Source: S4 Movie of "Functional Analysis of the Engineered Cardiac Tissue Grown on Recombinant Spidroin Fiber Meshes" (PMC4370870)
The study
The authors seed ventricular heart cells from 1-3 day old Wistar rats on electrospun meshes of recombinant spider silk protein (spidroin), and test cell attachment, contraction and electrical excitation of the resulting layers.

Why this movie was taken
It is one of two optical mapping recordings of a composite sample, a round cover glass with one half covered by rS2/12-Linker-RGDS spidroin fibers and the other half coated with fibronectin. The 4-5 day old layer is loaded with the calcium indicator Fluo-4 and kept at room temperature. Point electrical stimuli are given with a platinum wire; the two recordings differ in the side stimulated. Which half is spidroin in this view is not stated. Single panel, processed (wavelet filter and Gaussian blur) and shown in false colour representing the Fluo-4 signal; the colour scale is not given. Camera rate 68 frames per second; whether the file keeps every frame is not stated. No clock or scale bar; cover glasses were 12 or 22 mm wide.

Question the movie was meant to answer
How does the calcium signal change over space and time after stimulation, and how do the two halves compare?

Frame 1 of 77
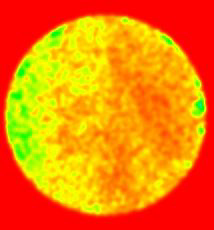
This is a sheet of neonatal rat ventricular cells, mostly cardiomyocytes with probably some fibroblasts, grown as one layer across two supports: spidroin fibers and fibronectin. In such layers, a depolarised cardiomyocyte opens L-type calcium channels. The entering calcium triggers ryanodine receptors to release more from the sarcoplasmic reticulum, and the myofilaments contract. Current passing through gap junctions excites the next cell, so one point stimulus can spread as a wave, followed by recovery as SERCA and sodium-calcium exchange clear the calcium. Fluo-4 reports that calcium, which follows the action potential but outlasts it. The test is whether excitation crosses the seam between the supports and travels equally well on both.

At this moment the layer shows no clear wavefront. Most of it sits at a similar, patchy level, probably near diastolic calcium. The cells along one margin differ most, in a broad, ragged band, and small spots dot the opposite rim. If the scale's background end means low signal, that band has higher Fluo-4 signal, either from early activation near the electrode or from uneven dye, cell density or edge effects; one frame cannot separate these. A faint, partial step near the midline may mark the seam, but does not reveal which half is spidroin.

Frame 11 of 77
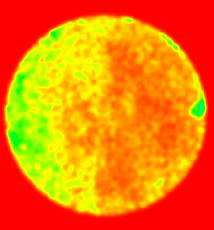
The layer still looks quiescent, between beats: no calcium front leaves either margin over these ten frames, about 0.15 s if every camera frame was kept. Monolayers like this usually conduct at centimetres per second, fast enough for a wave to cover much of the cover glass in that time, so an advancing front should have shown. Instead, the patches in the broad marginal band reshuffle like noise while the band as a whole keeps its higher level and its place. That weakens the early-activation reading and favours a fixed offset from dye loading, cell density or the edge; the companion recording, stimulated from the opposite side, shows the same band at rest. In the last frames, cells around one small dim spot in the band brighten slightly, but no more than this area's earlier fluctuations.

The step near the midline is now clearer above and below the centre and stays put, as a seam between supports would and a wavefront would not. The cells beyond it have drifted very slightly toward the background end of the scale, possibly the tail of calcium removal after an earlier beat, or baseline drift. One compact rim spot on that side persists without spreading; it could be the electrode site or an edge effect.

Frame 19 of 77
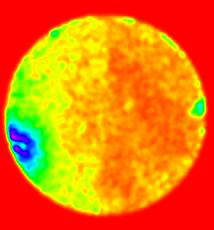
The layer has now been excited at one point on its margin, almost certainly by the electrode: the cardiomyocytes there raise their calcium steeply while the half beyond the seam stays near rest. This supports reading the background end of the scale as low signal. The opposite rim spot does not respond, so my suggestion that it marked the electrode now looks wrong.

The rise begins within the former marginal band and at first mostly intensifies in place. Its edge barely advances until the last few frames, when it widens inward and along the rim. Probably the directly depolarised cells release stored calcium while their current must still charge many resting neighbours through gap junctions; the slow calcium upstroke and filtering could also make the edge lag behind the voltage.

A small gap of weaker signal splits the focus into two lobes. It was visible before the rise, so the electrode tip may be shading the cells, or cells there may be missing or damaged.

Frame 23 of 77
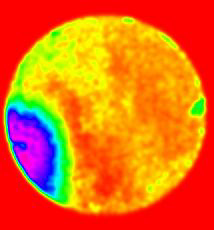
The stimulated cardiomyocytes have recruited their neighbours, and the two lobes have joined into one active region around the gap. Calcium near the electrode keeps climbing while strong signal spreads inward and along the rim, farther in one rim direction than the other. This fits regenerative excitation through gap junctions, with each new cell triggering its own sarcoplasmic release; passive spread of current should fade with distance.

The weak leading edge moves quickly at first, then slows, while strong signal catches up behind it and steepens the front. Part of the apparent advance is therefore cells completing their calcium upstroke in place. Filtering may have exaggerated the early foot.

Just ahead, a band falls below its earlier level. Filter undershoot is likelier than real calcium removal, so the fading midline step there says little about physiology. The gap brightens partly, through its own response or blur from neighbours. The front has not reached the seam, leaving conduction across it untested.

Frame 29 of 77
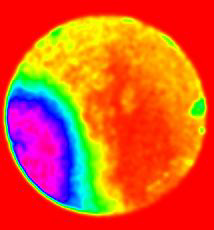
The excitation wave has resumed its advance: the strong front and its weaker foot move inward and along both rim directions, recruiting unstimulated cardiomyocytes far from the electrode. Cells nearest the electrode reach their highest signal midway and then ease slightly, as if sarcoplasmic release has peaked and removal is starting to match it, though the drop is small enough to be filtering.

The front almost stalled before this surge, repeating the earlier cycle of foot jumping ahead and strong signal catching up. Each surge coincides with dips in distant resting cells, so temporal filtering probably creates much of the stepping; real propagation may be smoother.

The strong front crossed about a tenth of the diameter, roughly 1–2 cm/s if every camera frame was kept. That is slow, plausibly because of room temperature, and makes my early expectation of near-complete coverage in 0.15 s too high. Only the weak foot reaches the midline, beside the rim, so crossing remains unproven.

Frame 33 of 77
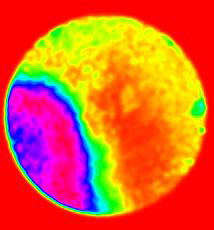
The cardiomyocytes excited first are now past their calcium peak. Signal falls steadily from the gap at the electrode outward while the highest signal moves into a crescent just behind the front. That ordered, deepening decline makes my earlier suspicion that filtering caused the drop less likely. Release from the sarcoplasmic reticulum is probably ending there, with SERCA and sodium-calcium exchange now outpacing it; no uptake is measured directly, and filtering may still exaggerate the fall.

Ahead of this crescent, the strong front advances nearly another tenth of the diameter, inward and along the rim. Its weak foot keeps pace along the rim where the wave leads, but advances less elsewhere and hardly at all toward the far rim. There the front steepens mainly because cells already in the foot complete their upstroke, so its speed is not a clean conduction velocity.

Cells in the distant half and along the far rim brighten together without any wave reaching them, most likely a filter rebound. Strong signal remains short of the midline, so conduction across the seam is still untested.

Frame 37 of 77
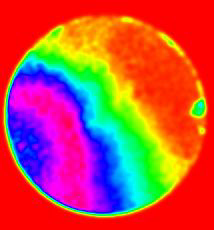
Excitation now appears to be crossing the presumed seam: on the flank where the wave ran ahead along the rim, strong calcium signal passes the midline, and intermediate signal extends well into the far half. Current through gap junctions is probably triggering new calcium release in cardiomyocytes beyond the midline, although those cells have not yet reached peak signal. No gap or halt marks that crossing. On the opposite flank, only the weak foot reaches the midline, so the seam is not yet tested along its whole length.

The foot jumps ahead first and strong signal follows unevenly, so the upstroke zone widens, especially in the far half. Faster conduction or a slower calcium rise could do this, but distant resting cells dip again during the jump, which points to the filter. The width therefore cannot yet be credited to either support.

Behind the front, the high-calcium crescent moves inward and fades slightly, while decline near the electrode widens and deepens, consistent with continued calcium removal.

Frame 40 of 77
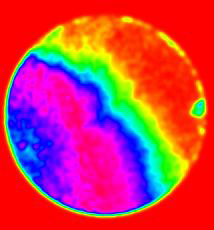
Cardiomyocytes beyond the presumed seam have now carried their calcium rise through to near-peak signal on the flank that leads along the rim. This turns the probable crossing into a much firmer one: the cells there release calcium to about the same displayed level as those behind them, which passive current spread would be unlikely to produce. The scale may be normalised, so equal amplitude on the two supports is not established. On the other flank, strong signal nears the midline but has not crossed it.

The foot again barely moves while strong signal fills in behind it, fastest on the leading flank, and the wide upstroke zone of the far half has narrowed. This weakens a lasting support-related difference in calcium rise and favours filter timing. A kink in the front near the centre has blocky edges, so it is poor evidence for local conduction delay.

Near the electrode, signal keeps falling patchily yet stays well above rest, consistent with removal being slower than the rise.

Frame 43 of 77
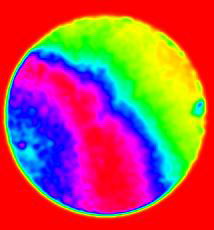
Excitation continues into the far half. Near the centre, strong signal now just crosses the presumed seam, and on the leading flank it travels farther along the rim, so transmission no longer rests on one flank. On the opposite flank the front advances less, and strong signal has yet to cross.

Cardiomyocytes in the crescent behind the front climb to the highest level so far, so the slight fading I noted earlier was probably filtering. The scale appears to wrap at its top, but the smooth rise into the crescent marks it as peak calcium, not rest. Cells near the electrode keep losing signal over a wider area while the rest of the layer gains it, which strengthens the case for real calcium removal there.

The whole distant half brightens, including the farthest rim and its compact spot, most abruptly at the end. A wave should recruit nearer cells first, so this near-simultaneous rise is probably filter rebound. It hides the foot and may exaggerate the front's advance.

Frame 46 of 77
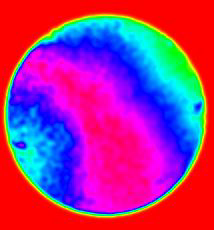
Excitation now reaches deep into the far half, and strong calcium signal has crossed much of the presumed seam, including part of the lagging flank. Only near the rim on that flank does the seam still show just intermediate signal. The central kink has smoothed out, so it did not mark a lasting conduction block.

Cells across the distant half keep rising, in order of distance from the front, and the lowest signal is confined to the farthest rim. I attributed their earlier brightening to filter rebound, but this sustained, graded rise suggests it included real early upstroke. The frame-to-frame surges repeat every eight frames, so they come from the processing, as may the very wide intermediate zone. Averaged over longer spans, however, the strong front has gone about twice as fast beyond the seam as before it. The companion recording, excited from the opposite side, also shows faster conduction on this half, so the speed-up probably belongs to the tissue or its support rather than to distance from the electrode.

Cardiomyocytes near the electrode continue to lose calcium as the trailing edge moves inward, while the crescent dims slightly. The former gap stays brighter than its recovering neighbours, perhaps from damaged cells clearing calcium slowly or an electrode artifact.

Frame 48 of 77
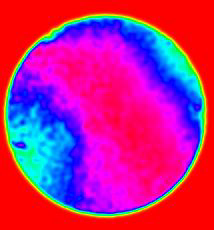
Excitation has now recruited most of the far half, leaving only a wedge of cells at its farthest rim near the low end of the range. On the lagging flank, strong calcium signal fills in almost to the rim, so the delay beside the presumed seam was not a block. A small notch of weaker signal remains at that flank's rim, but it lies well within the near half, away from the midline, so it marks late or sparse cells or an edge effect rather than the seam.

Cardiomyocytes beyond the midline now carry the highest signal, at least matching the near half on this scale, which shows robust calcium release there but not which support is stronger. The intermediate zone has narrowed again, arguing against a persistently slow upstroke. The strong front gained about a tenth of the diameter in two frames, more than the far half's average pace; temporal filtering and cells completing their upstroke in place could account for that excess.

Behind the peak, cells on the leading flank dim first, broadly following activation order. The trailing edge barely moves, so calcium removal lags recruitment and the active region widens.

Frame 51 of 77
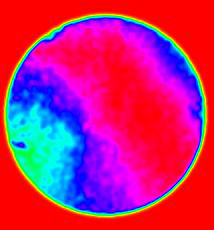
The excitation wave is running out of unexcited tissue: cardiomyocytes in the last wedge at the far rim are now in their calcium upstroke, with only a thin strip still low. Strong signal gains roughly another tenth of the diameter in three fairly even steps, more steadily than the last surge. Peak calcium shifts farther into the far half and climbs, so release there remains robust, though differences in dye loading or scaling still prevent comparing the supports. The compact far-rim spot is absorbed as its neighbours rise, with no sign that it paced or blocked them.

Calcium removal now spreads visibly. Cells near the electrode keep falling, and a broad area on the leading flank drops together to intermediate signal, leaving a fairly straight boundary with the peak region. That boundary follows earlier activation there, but its closeness to the presumed seam means a support-related difference in decay is possible. The gap at the electrode also dims, though it stays above its neighbours, which weakens a fixed artifact and fits delayed removal or blur.

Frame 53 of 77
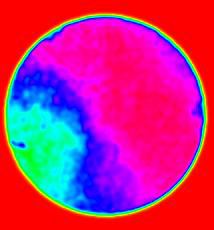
Excitation has reached the end of the layer: the last wedge of cardiomyocytes at the far rim completes most of its calcium upstroke, leaving only weak intermediate signal against the edge. With no resting cells ahead, the wave should die there, and the recently activated, probably refractory cells behind give it no obvious way back; no second front appears. I called the compact far-rim spot absorbed, but a notch there, probably the same spot, still lags its neighbours, perhaps from sparse or damaged cells or an edge effect.

The peak region broadly dips slightly as the rim fills, which could be release giving way to removal or filter timing, since the dip is nearly simultaneous. Near the electrode, calcium decline continues and its edge creeps inward by only a few percent of the diameter. The straight boundary beside the peak region hardly shifts, which keeps a seam-related difference in decay possible, though slow removal after staggered activation could look the same.

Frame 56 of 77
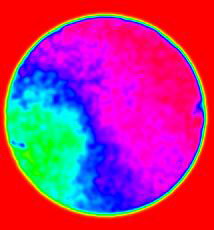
Recovery now dominates the layer, following the order of activation. The last cardiomyocytes to be excited, along the far rim, finish their upstroke and hold the highest signal, while those across the middle and on both flanks lose calcium. Because the decline deepens over successive frames and the peak is left at the far rim, last frame's broad dip looks like real onset of removal rather than filter timing alone. SERCA and sodium-calcium exchange probably now outpace release there.

Near the electrode, signal falls further but stays above rest, and the bright gap shrinks to two spots, which fits delayed decay.

On the leading flank the straight boundary softens into a gradient as cells beyond it also fall, which there fits staggered activation. On the lagging flank, cells on the two sides of the seam peaked together, yet the near side is already slightly lower, a first hint that removal may differ across the seam. The notch at that flank's rim, short of the midline, nearly closes as its late cells catch up. The far-rim notch persists, and no new front appears.

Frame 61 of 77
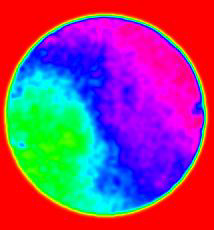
Calcium removal now extends across the whole layer: even the last-activated cardiomyocytes at the far rim have passed their peak and started to fall, though they still hold the highest signal. The decline is smooth and occurs largely in place, with each region following its own activation time, as expected if SERCA and sodium-calcium exchange clear calcium locally. Cells near the electrode change least, easing only slightly further, which fits slowing removal as they approach rest. The gap there shrinks to one small spot, while no new front appears.

On the lagging flank, near-half cells drop quickly, exposing a fairly straight step at the presumed seam, with higher signal beyond it. Before the beat, the far side tended to be lower, so a fixed baseline offset is unlikely. Cells just either side of this step rose within about half a frame of each other and peaked together at nearly the same displayed level, so later activation or a larger displayed amplitude explains little of it. Slower calcium removal beyond the seam, from slower uptake or a longer action potential, is the better reading. The leading flank shows a broader gradient instead, because the wave crossed it over several frames.

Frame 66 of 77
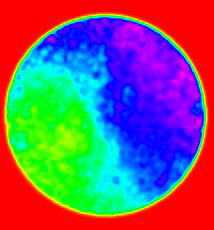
Calcium removal continues throughout the layer and is now fastest in near-half cells toward the centre, while cells near the electrode ease only slightly. The far half also drops well below its peak within five frames (about 0.07 s if every camera frame was kept), but just beyond the seam it falls more slowly than the near side, although it holds more signal. SERCA and sodium-calcium exchange should work faster when cytosolic calcium is high, so this is not what later activation alone predicts. The slow fall near the electrode does fit cells nearing rest. The lowest signal lies a little inward of the electrode, so recovery follows activation order only roughly. The gap there fades towards its neighbours, which supports delayed decay.

On the lagging flank, the step at the presumed seam stays in place and grows a little, which supports slower removal beyond it. The companion recording, in which this half is excited first, also shows longer calcium transients here than across the seam, so the difference does not depend on which half the wave reaches first. The leading flank still shows a gradient. Beyond the midline, one small patch recovers ahead of its neighbours and a short streak near the rim lags, probably local differences in cells or dye. No second wave appears.

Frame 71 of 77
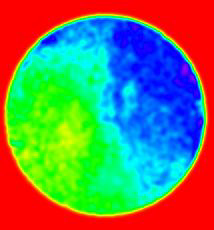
The layer keeps clearing calcium, and recovery now sweeps the far half in roughly the order it was excited. Beyond the midline, cardiomyocytes on the leading flank and in the centre drop to intermediate Fluo-4 signal, while those at the far rim toward the lagging flank fall last and keep only small remnants near peak. Near the electrode, cells and the former gap ease slightly toward rest, as expected when SERCA and sodium-calcium exchange have little calcium left to move.

The step at the presumed seam stays in place and now runs from the lagging rim to near the centre, because near-half cells up to that rim have recovered. A small remnant persists at the lagging rim within the near half, where the late-filling notch was, separate from the seam. Beyond the step, signal again falls slightly less than on the near side despite starting higher, as expected from slower removal there.

The early-recovering patch lengthens alongside the seam. Its cells rose to the same displayed peak as their neighbours, so it marks faster recovery rather than weak release, with a time course like that of the near half. The far-rim notch is different: it rose late and only about half as far as other cells, perhaps because cells there are sparse or damaged, or from edge blur. No second wave appears.

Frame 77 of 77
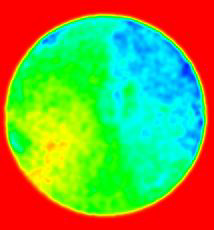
The layer is still relaxing, but cells at the electrode reverse course. Around the former gap, a weak rise begins soon after the previous note's frame and strengthens in the last two, where it visibly widens inward, while the cardiomyocytes around it keep falling to their lowest signal since the wave passed. Renewed calcium release from a second stimulus probably explains this: the rise is local, at the original activation site, and about 64 frames after the first (roughly 0.94 s if every camera frame was kept). The companion recording fits pacing at about that interval, because its first frames show a previous wave's tail much like that in its last frames, 64 frames later. The recording ends before the rise spreads, so a stimulus artifact or end-of-record filtering remains possible.

Elsewhere, calcium removal continues in place. The far half falls most, leaving only small high-signal remnants along its rim, and the patch beside the seam still leads.

The step at the presumed seam survives on the lagging flank as both sides fall, but the far half has not reached rest. The movie therefore shows excitation crossing the seam and both halves releasing calcium robustly, with slower calcium removal beyond the seam where both sides were excited together. It does not show which support that half carries.

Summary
This monolayer of neonatal rat ventricular cells relays excitation: a depolarised cardiomyocyte releases stored calcium, excites neighbours through gap junctions, then clears calcium by SERCA and sodium-calcium exchange. That mechanism is known from other work; the movie shows only Fluo-4 calcium. Times assume every camera frame was kept.

The layer was quiet at first. From frame 12 (0.16 s), calcium rose clearly at one margin, almost certainly at the electrode, and from about frame 19 (0.26 s) it spread inward and along the rim. Cells there were past their peak by frame 33 (0.47 s). Strong signal crossed the presumed seam at frame 37 (0.53 s), earliest on the flank nearer the electrode, and reached the far rim by frame 53 (0.76 s). Recovery, in roughly the order of activation, dominated from frame 56 (0.81 s). At the end (1.12 s) the near half was low, the far half was still elevated, and calcium rose again at the electrode, probably from a second stimulus.

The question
Largely. The movie clearly shows one calcium wave starting at a point (frames 12–29), crossing the presumed seam without lasting block (37–48), filling the far half (51–56) and decaying in roughly activation order (56–77). Both halves therefore support propagated excitation and strong calcium release.

The halves are not identical. Averaged over many frames, the wave covers about 1.5 diameters per second in the near half and 3 in the far half, or very roughly 2–3 and 4–7 cm/s for 12–22 mm glasses. The companion recording, stimulated from the other side, gives nearly the same speeds for the same halves, so distance from the electrode is not the cause. Both are well below the 24 cm/s reported for neonatal rat monolayers at 37 °C (PMC3596330); room temperature may contribute, and dropped frames would make the speeds here look too high, not too low. The far half also recovers more slowly (below).

Limits remain. Signal has no calibrated scale, the processing makes the front surge every eight frames, and the view does not identify the spidroin half, so neither difference can be assigned to a support.

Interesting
1. Recovery leaves a sharp step at the presumed seam (frames 61–77), the reverse of the resting difference in frame 1. On the lagging flank, cells either side rise within half a frame of each other and reach nearly the same displayed peak, yet the signal stays above half-maximum for about 0.36 s before the seam and 0.45 s beyond it. The companion recording shows the longer transients on the same half although it is excited first there, but its display saturates, so the size is uncertain. Slower uptake or a longer action potential could explain this. I am fairly sure of the difference, unsure of its cause. Voltage and calcium mapping together, with the supports labelled, would separate these.

2. The wave runs farther along one flank (frames 29–46). The electrode lies nearer that flank, which explains part of its early crossing, but the strong front also moves somewhat faster along that rim than straight inward. Aligned cells or fibers could do this, as could uneven cell density. Confidence is low to moderate. Pacing from several sites, followed by staining for actin and connexin 43 in the same sample, would test it.

3. The electrode region reactivates near the end (frames 71–77) while the far half is well above its level before the first wave. The two rises are about 64 frames (0.94 s) apart, and the companion recording is consistent with pacing at about that interval. There the tail of the previous wave is visible at the start; here it is not, so this may be the first beat after a pause. Faster pacing might leave calcium accumulating in the slower half. Confidence is low, since filtering could contribute. Longer recordings at several rates with stimulus timing would show.

